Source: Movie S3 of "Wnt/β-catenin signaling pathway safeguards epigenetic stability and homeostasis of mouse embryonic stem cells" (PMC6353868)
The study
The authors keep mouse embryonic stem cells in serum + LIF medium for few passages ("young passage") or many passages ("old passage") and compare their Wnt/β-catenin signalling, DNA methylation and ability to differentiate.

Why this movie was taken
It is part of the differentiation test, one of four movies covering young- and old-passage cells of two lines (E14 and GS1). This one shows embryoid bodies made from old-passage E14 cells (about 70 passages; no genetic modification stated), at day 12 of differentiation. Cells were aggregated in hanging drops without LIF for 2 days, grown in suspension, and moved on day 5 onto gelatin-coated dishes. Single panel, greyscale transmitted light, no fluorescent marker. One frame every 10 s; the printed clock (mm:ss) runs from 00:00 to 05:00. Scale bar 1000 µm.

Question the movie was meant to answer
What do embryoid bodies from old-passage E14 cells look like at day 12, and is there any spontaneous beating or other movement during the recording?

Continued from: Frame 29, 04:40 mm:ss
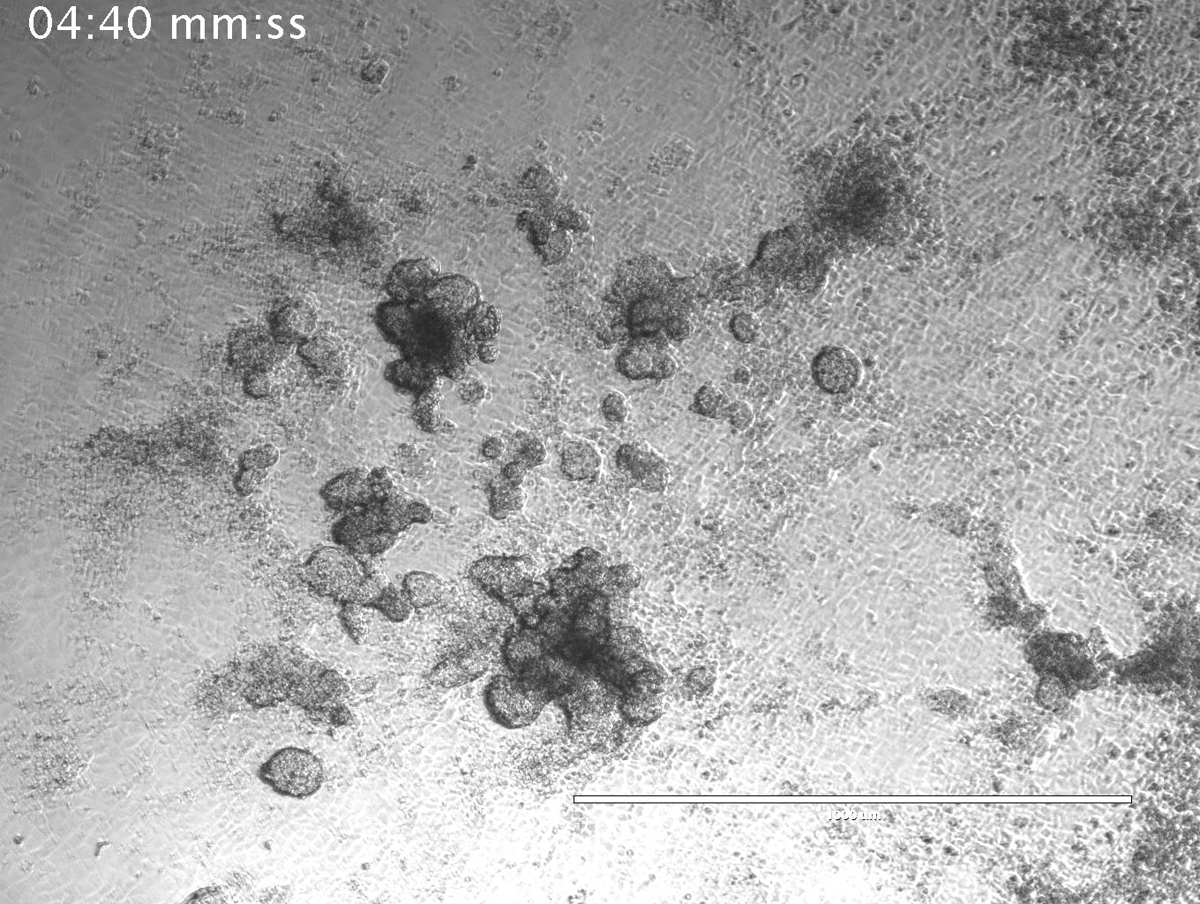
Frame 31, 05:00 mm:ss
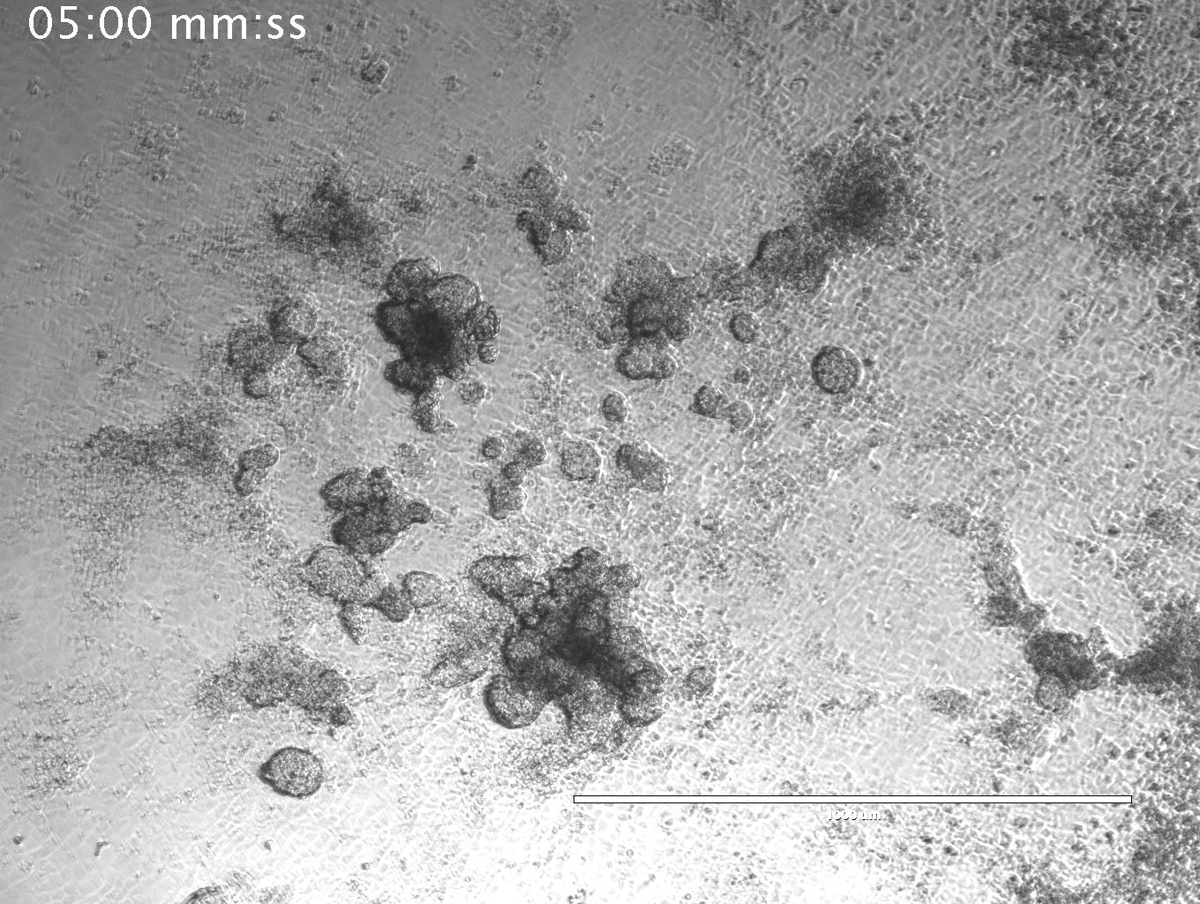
The old-passage embryoid bodies finish the recording as they began it, with no detectable contraction. From 04:40 to 05:00 the lobed masses, smooth spheres, strands and spread sheet all keep their outlines and positions, including the sheet beside the largest mass, where a shortening core would probably pull. The small body beside the sphere also stays where it settled.

Over five minutes, the only clear displacements have been of small loose bodies, probably carried by the medium; apart from a slow shift of the whole view, the tissue strays by less than about 0.5 µm from frame to frame. In the paper's young-passage recordings, at the same interval and scale, the beating tissue is displaced by more than 2 µm in 16 of 31 frames for E14 and 7 of 31 for GS1. Beating of that kind would therefore almost certainly have been caught here.

This field shows attached, multilayered tissue without visible cardiac function at day 12. Immature or silent cardiomyocytes, rare beats (a twentieth of each cycle would still be missed about 20% of the time), weak beating deep in the masses, or beating elsewhere in the dish remain possible. The contrast fits reduced cardiac differentiation after long passage, but one field per condition cannot prove that cause, and lineage markers would be needed.

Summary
Withdrawing LIF removes a signal that keeps mouse ES cells self-renewing, so aggregated cells begin to differentiate while signalling to one another. After plating on gelatin, cells spread outward and the cores stay multilayered. In other mouse ES cultures, some mesoderm becomes cardiomyocytes, whose calcium cycling and gap-junction coupling drive spontaneous beating by about this stage; one study saw the first beating foci at day 8 and a peak at days 11 to 12 (PMC3965413).

At 00:00 these day-12, old-passage bodies already form a nearly continuous sheet bearing dense lobed masses up to about 320 µm across, smooth spheres of roughly 80 to 100 µm, and strands linking larger piles. From 00:00 to 05:00 no tissue visibly contracts, spreads or changes shape. Only small loose bodies move: throughout the recording they stream past in nearly one direction, typically at 10 to 20 µm per second, and some slow and settle. One comes in between 01:20 and 02:00, creeps along the edge of a smooth sphere until about 03:20 and then stays put. The attached tissue does not follow this flow, so it is anchored and mechanically quiet on this timescale, although crawling or growth over hours would be too slow to register.

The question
The movie shows what the embryoid bodies look like: attached, heterogeneous tissue with compact lobed masses, spheres and strands on a spread sheet. It shows no detectable beating. In every one of 31 frames the tissue stays within about 0.5 µm of its usual position once a slow shift of the whole view is allowed for.

The sparse sampling weakens this less than it seems. The paper's young-passage movies, at the same 10 s interval, catch beating as irregular jumps: tissue is displaced by more than 2 µm in 16 of 31 frames for E14 (up to about 12 µm) and in 7 of the first 31 for GS1 (up to about 5 µm). The old-passage GS1 movie is as still as this one. Beating like that of the young cells would almost certainly have shown here, and the authors' legend likewise reports no beating in old-passage bodies at this stage. Rare, brief or very small contractions, or beating deep in thick cores or outside the field, remain possible. With one field per condition and no lineage markers, the movies fit a loss of cardiac function after long passage but do not show its cause, or whether silent cardiomyocytes are present.

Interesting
First, the smooth, sharply bounded spheres and buds contrast with the flattened sheet. Strong cell–cell adhesion could keep them compact, as in residual pluripotent colonies or epithelial vesicles. The shape is clear but the identity is a guess. Staining for Oct4, Nanog, E-cadherin, Gata4 and Sox17, with optical sectioning for lumens, would help separate these.

Second, dense strands join some piles and hold position throughout. They could be cell bridges under steady tension, or remnants of aggregates that fused and spread apart. Confidence in either is low. Laser cutting would reveal tension through recoil, and imaging from day 5 would show how they formed.

Third, many loose bodies drift over the tissue and some slow and come to rest. Carriage by the medium is very likely, given the shared direction and speed; what drives the flow, perhaps warming or recent handling of the dish, is a guess. Whether they are shed dying cells, viable cells or debris is unknown. Annexin V and a viability dye would tell, and longer imaging would show whether any cells reattach.

